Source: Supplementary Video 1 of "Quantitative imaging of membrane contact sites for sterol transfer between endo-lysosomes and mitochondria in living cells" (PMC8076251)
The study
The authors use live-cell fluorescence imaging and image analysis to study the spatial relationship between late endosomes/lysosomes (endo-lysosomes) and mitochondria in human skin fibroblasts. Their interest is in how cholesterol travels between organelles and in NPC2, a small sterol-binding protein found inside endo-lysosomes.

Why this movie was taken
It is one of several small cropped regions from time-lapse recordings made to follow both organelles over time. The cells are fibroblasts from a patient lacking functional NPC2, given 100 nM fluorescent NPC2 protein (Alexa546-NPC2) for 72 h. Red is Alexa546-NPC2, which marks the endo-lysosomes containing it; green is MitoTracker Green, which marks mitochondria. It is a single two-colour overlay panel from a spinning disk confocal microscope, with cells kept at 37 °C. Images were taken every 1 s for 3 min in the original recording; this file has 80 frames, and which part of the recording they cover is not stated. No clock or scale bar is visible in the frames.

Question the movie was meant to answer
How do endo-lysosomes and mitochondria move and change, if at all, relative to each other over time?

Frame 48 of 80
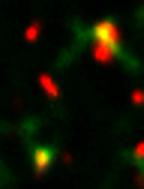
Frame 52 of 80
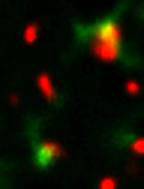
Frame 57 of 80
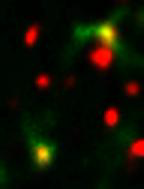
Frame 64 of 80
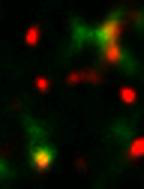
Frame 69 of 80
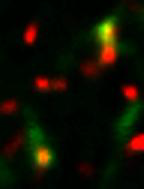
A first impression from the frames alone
Endo-lysosome parts at a mitochondrial branch point. Seen: the joined NPC2 mass narrows between a part that stays on the mitochondrial bulb and a part below it (57-59). The lower part then elongates (61), leaving a smaller body at the mitochondrion and dim NPC2 material moving away (64-66). The narrowing lies where a mitochondrial arm meets the bulb. Known: ER contacts can mark endosome fission sites, and lysosome contacts can mark mitochondrial fission sites. Inference: here the mitochondrion could act in the reverse direction, as an anchor or constriction site against which motors pull an endo-lysosome apart. Two clustered vesicles separating would look the same. The notes describe the parting but do not test its position relative to the mitochondrial arm.

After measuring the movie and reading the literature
Compartment appears to split beside a branched mitochondrion
In one event in one cell, a digestive compartment touching a branched mitochondrion looks as if it parts, as the paper itself reports; one gap lies at the mitochondrion and another clear of it, and separate compartments coming apart would look the same.

What cannot be tested here comes first. The red label is protein inside endo-lysosomes, clipped in display and seen in one plane. There is no membrane or ER marker and no tether loss, so neither one vesicle against two, nor any role of the mitochondrion, can be decided.

The parting itself is visible, as one event in one movie, but the reader joined two gaps. The upper gap separates a lobe on the mitochondrial bulb from a lower lobe. Its dip is 0.65 at frame 57 and 0.54 at 61, but two lobes exist at 50, the neck fills at 58, and it is deep only at 77, 79 and 80. It does lie on mitochondrial signal: 2 of 2 split points at a high threshold, as the reader said. The lower gap opens when the lower lobe stretches and a piece leaves at 62-63. It is 17-20 px from mitochondrial signal, with green near background.

Before the parting, several red lobes gathered at the bulb and regional red rose from 139-152 to 180-186 thousand units over frames 41-48. Red then moved from the lower lobe to the leaving piece, which fits fission of one body or departure of a touching one. In the same movie a free body with no mitochondrion beside it goes from one elongated shape at frame 55 to two spots at 56, so parting does not require a mitochondrion.

By eye, bodies in apparent contact with mitochondria part in 2 of 4 other movies opened (Videos 5 and 6). Across the main movie and Videos 5-7, lasting splits within 3 px of mitochondria were 0 of 15, 3 of 28, 3 of 11 and 3 of 9 at four thresholds, against 2.7, 5.7, 2.3 and 2.5 expected from random points in the same bodies. Two thresholds fall below chance and two slightly above, so there is no consistent preference. The set is small, dominated by Video 5 and from one cell.

The source paper reports this event in its video legend, text and Fig. 7A with arrowheads, and draws the same comparison with endosome-ER contacts. Figs 8, 9 and S8 show contact sites, not fission positions. The nearest other papers opened place ER contact or ER-linked actin at endosome and lysosome fission sites.

I favour touching or partly joined endo-lysosomes losing a piece beside a mitochondrion (about 55%), with true fission of one body next (about 30%) and a mitochondrial anchor or constriction at about 10%. Little is new: only that one gap is on the mitochondrion and the other is off it.

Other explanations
(a) True fission of one endo-lysosome, mitochondrion incidental, ER or motors possible (about 30%). For: stretched lower body and loss of its red as the piece leaves; ER-linked actin or ER contact at endosome and lysosome fission sites is known. Against: clipped red, no membrane or ER marker; lobes were already several beforehand. (b) Mitochondrion as anchor or constriction site (about 10%). For: upper neck on mitochondrial signal, 2 of 2 split points at the highest threshold (expected 1.4 by chance) and 2 of 3 in the first detector; the two lobes stay by the bulb for tens of frames. Against: the piece that leaves detaches away from it; pooled persistent splits within 3 px of mitochondria are 0 of 15 (expected 2.7), 3 of 28 (5.7), 3 of 11 (2.3) and 3 of 9 (2.5) at four thresholds: no consistent excess. (c) Display, focus or bleed-through artefact alone (about 5%). Against: lobes and piece are followed over many frames; bright free red bodies carry green of only 4-17.

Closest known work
PMC8076251 (source, opened): nearest; same event, place and ER analogy; no position test. PMC11245118 (opened): ER-associated actin accumulates at endosomal and lysosomal fission sites; differs in that the marker is ER and actin, not mitochondria. PMC9274145 (opened): ER contact and actin define the position of endosome bud fission; it cites Rowland 2014 (PMC4634643, not opened). Abstract openings only, not opened: PMC8429648 (ER and lysosome at mitochondrial division sites, opposite direction), PMC5412567 (ER-endosome contacts promote tubule fission), PMC4021352 (motor tension supports vesicle fission), PMC10203878 (NPC1 mutations impair lysosomal tubules). Left as new: only the small description that two gaps are present, one on and one off the mitochondrion.

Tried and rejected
First split detector missed the frame 62 departure and in Video 5 counted 45 events, many probably reversible merging; it is replaced by a check, which requires two joined frames and three separate frames and recovers the frame 62 event at threshold 60. That detector is threshold-dependent: it gives nothing in this movie at 90, and finds the upper neck only at 130. Pooled counts are mostly Video 5 and may include one body more than once, so no significance is claimed. Red-signal conservation cannot decide one vesicle from two because of clipping and unknown axial movement. Bleed-through rejected from a check.

